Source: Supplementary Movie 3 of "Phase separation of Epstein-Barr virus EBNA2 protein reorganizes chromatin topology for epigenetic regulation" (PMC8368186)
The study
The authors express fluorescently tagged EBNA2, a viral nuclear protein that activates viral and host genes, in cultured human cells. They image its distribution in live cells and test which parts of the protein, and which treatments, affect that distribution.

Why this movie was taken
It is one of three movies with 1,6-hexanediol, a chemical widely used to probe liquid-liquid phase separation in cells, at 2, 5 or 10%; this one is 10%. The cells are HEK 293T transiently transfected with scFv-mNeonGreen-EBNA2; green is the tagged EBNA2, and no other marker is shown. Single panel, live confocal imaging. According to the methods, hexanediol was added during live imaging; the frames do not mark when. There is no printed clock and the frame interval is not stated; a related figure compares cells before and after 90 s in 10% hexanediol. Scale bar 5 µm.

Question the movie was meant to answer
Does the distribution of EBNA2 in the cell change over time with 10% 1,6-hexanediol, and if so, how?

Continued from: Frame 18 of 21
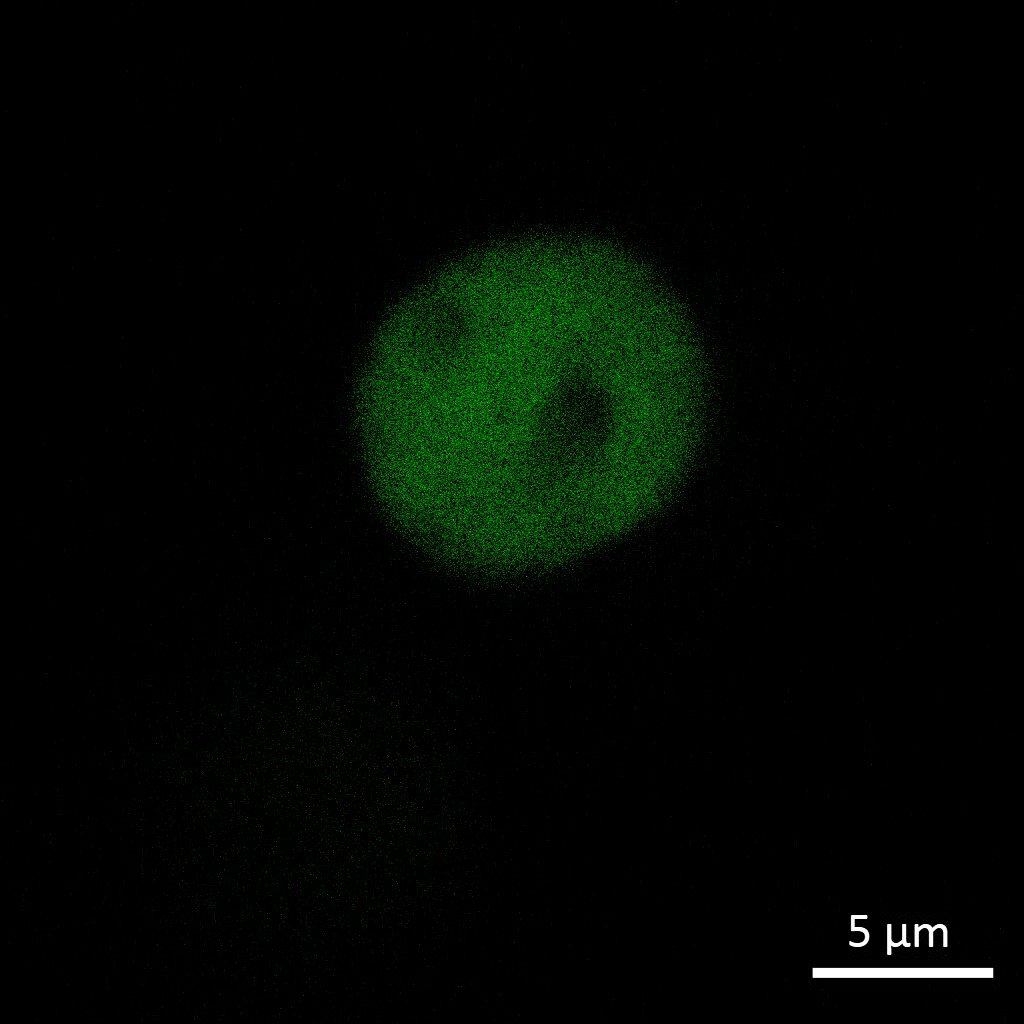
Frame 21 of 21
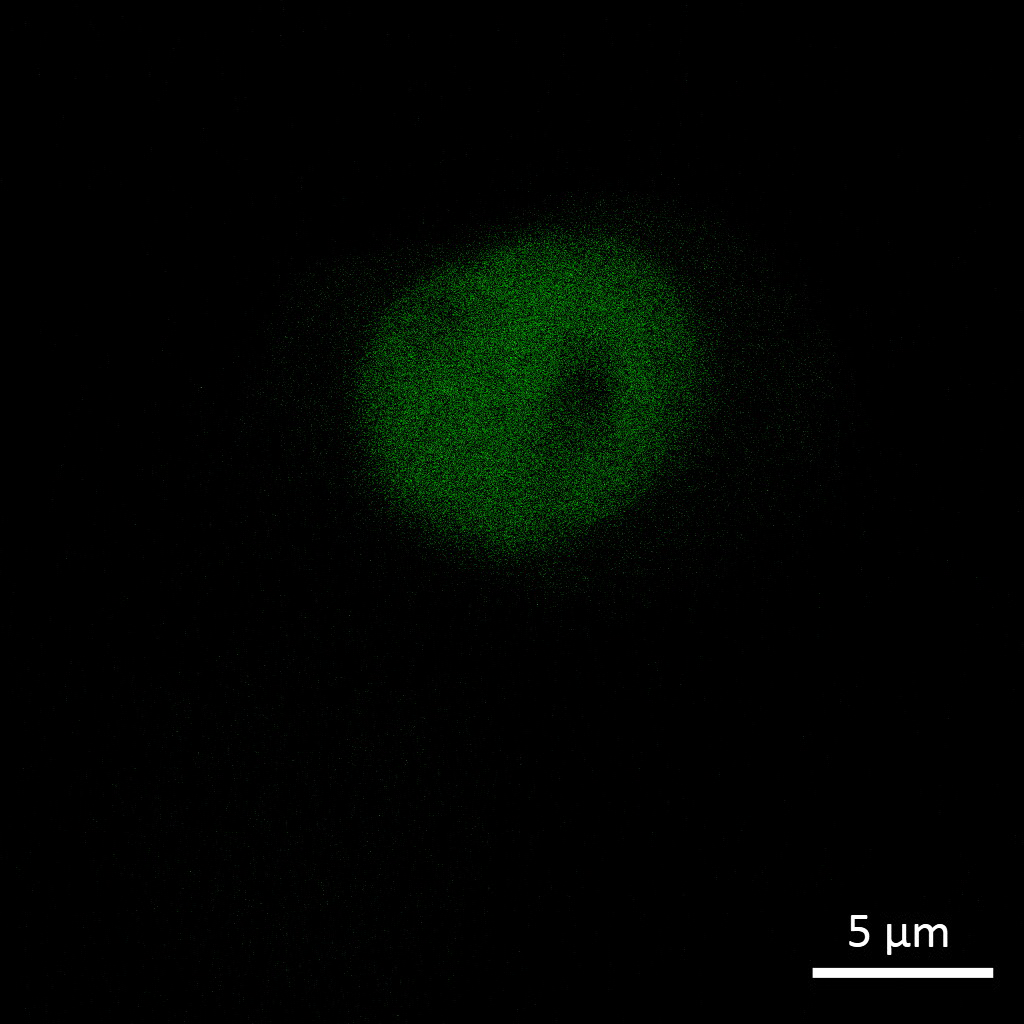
EBNA2 stays dispersed, with no focus re-forming, but the nucleus is now probably losing it to the cytoplasm. Nuclear signal falls by nearly a fifth, its edge softens, and a haze appears around it. The haze is barely above background in frame 19, clear in frame 20 and stronger in frame 21, reaching some 3-4 µm beyond the nucleus on one side. Bleaching could dim the nucleus but not raise signal outside it, and the nuclear signal was steady through the frames before dissolution. Defocus could blur the edge, though a broad, uneven haze with a fairly definite outer limit fits a cytoplasm filling with protein better. In yeast, hexanediol opens the permeability barrier of nuclear pores (PMC10376917), and high doses are reported to compromise membranes (PMC8369800), so either could let freed EBNA2 out. The envelope retention noted earlier was therefore probably temporary.

The neighbour's weak signal drops sharply in frame 19, through leakage or defocus. The main probable nucleolus still excludes EBNA2, while the other gap becomes less distinct.

Foci dissolved several frames before visible leakage, so bulk loss from the nucleus did not cause their collapse. EBNA2 foci are thus sensitive to 10% hexanediol, but this late damage warns against treating that as proof of liquid condensates.

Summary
EBNA2, which activates genes through DNA-bound host factors, gathers in dozens of nuclear foci in this transfected HEK 293T cell. From frame 1 to frame 12 the foci persist while the nucleus shifts and slowly turns. Their apparent gains, losses and shape changes are mostly explained by the optical section moving away and back, since the arrangement in frame 11 closely repeats that of frame 1 and the neighbouring cell brightens and fades over the same frames. The pool between foci starts to rise in frame 13, and in frame 14 most foci weaken together. By frame 16 almost all have dissolved, and the last traces are gone by frame 17. Foci of all sizes fade over the same frames, without visible fusion, as expected if hexanediol loosens weak contacts and EBNA2 escapes into the nucleoplasm. Freed EBNA2 still avoids two probable nucleoli. The nucleus moves and becomes rounder around frame 18. From frame 19 its signal falls, and a haze grows around it to frame 21, probably leakage into the cytoplasm. No focus re-forms. Without a clock, only frame order can be given.

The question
Yes: EBNA2 changes from discrete foci to a nearly even nucleoplasmic distribution, excluding probable nucleoli. Frames 1-12 show the focal state, 13-16 the transition and 17-21 the dispersed state. The movie answers clearly that the distribution changes and how. It answers only partly whether hexanediol is the cause: the addition time is unmarked, there is no untreated control, and one cell is followed. The abrupt, shared loss after a stable period, with a brighter pool between foci, argues against bleaching or defocus. The 2% and 5% movies end the same way, with foci giving way to a brighter pool, although at 2% a focus at the nuclear edge still lingers near the end. Sensitivity to 10% hexanediol fits weak, probably hydrophobic contacts but does not prove liquid condensates, and the delay after addition cannot be measured.

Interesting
1. The foci keep their arrangement. The curved band in frame 11 matches an elongated focus in frame 1, and a bright focus lost at frame 3 returns at the same place by frame 10. The whole pattern turned by roughly 10°, so chromatin or another scaffold may hold the foci. Confidence is high for the pattern, low for the scaffold. Test: 3D tracking with labelled chromatin, FRAP, and an RBPJ-binding mutant.

2. Freed EBNA2 still avoids two regions after its foci dissolve. If these are nucleoli, they kept enough structure or density to exclude it, so hexanediol did not erase all compartments equally. Confidence is moderate, as nucleoli were not marked. Test: co-image fibrillarin and NPM1, with free mNeonGreen as a control.

3. Probable leakage follows dissolution by several frames. Pore or membrane damage may release EBNA2 once it is mobile. The 2% movie shows no comparable haze after its foci fade, and the 5% movie at most a trace in its last frames, so release into the nucleoplasm does not require leakage. Confidence is moderate, since defocus could contribute and these are single cells. Test: z-stacks with a nuclear-pore marker, an inert nuclear reporter and a membrane-impermeable dye, followed by washout to ask whether foci re-form.

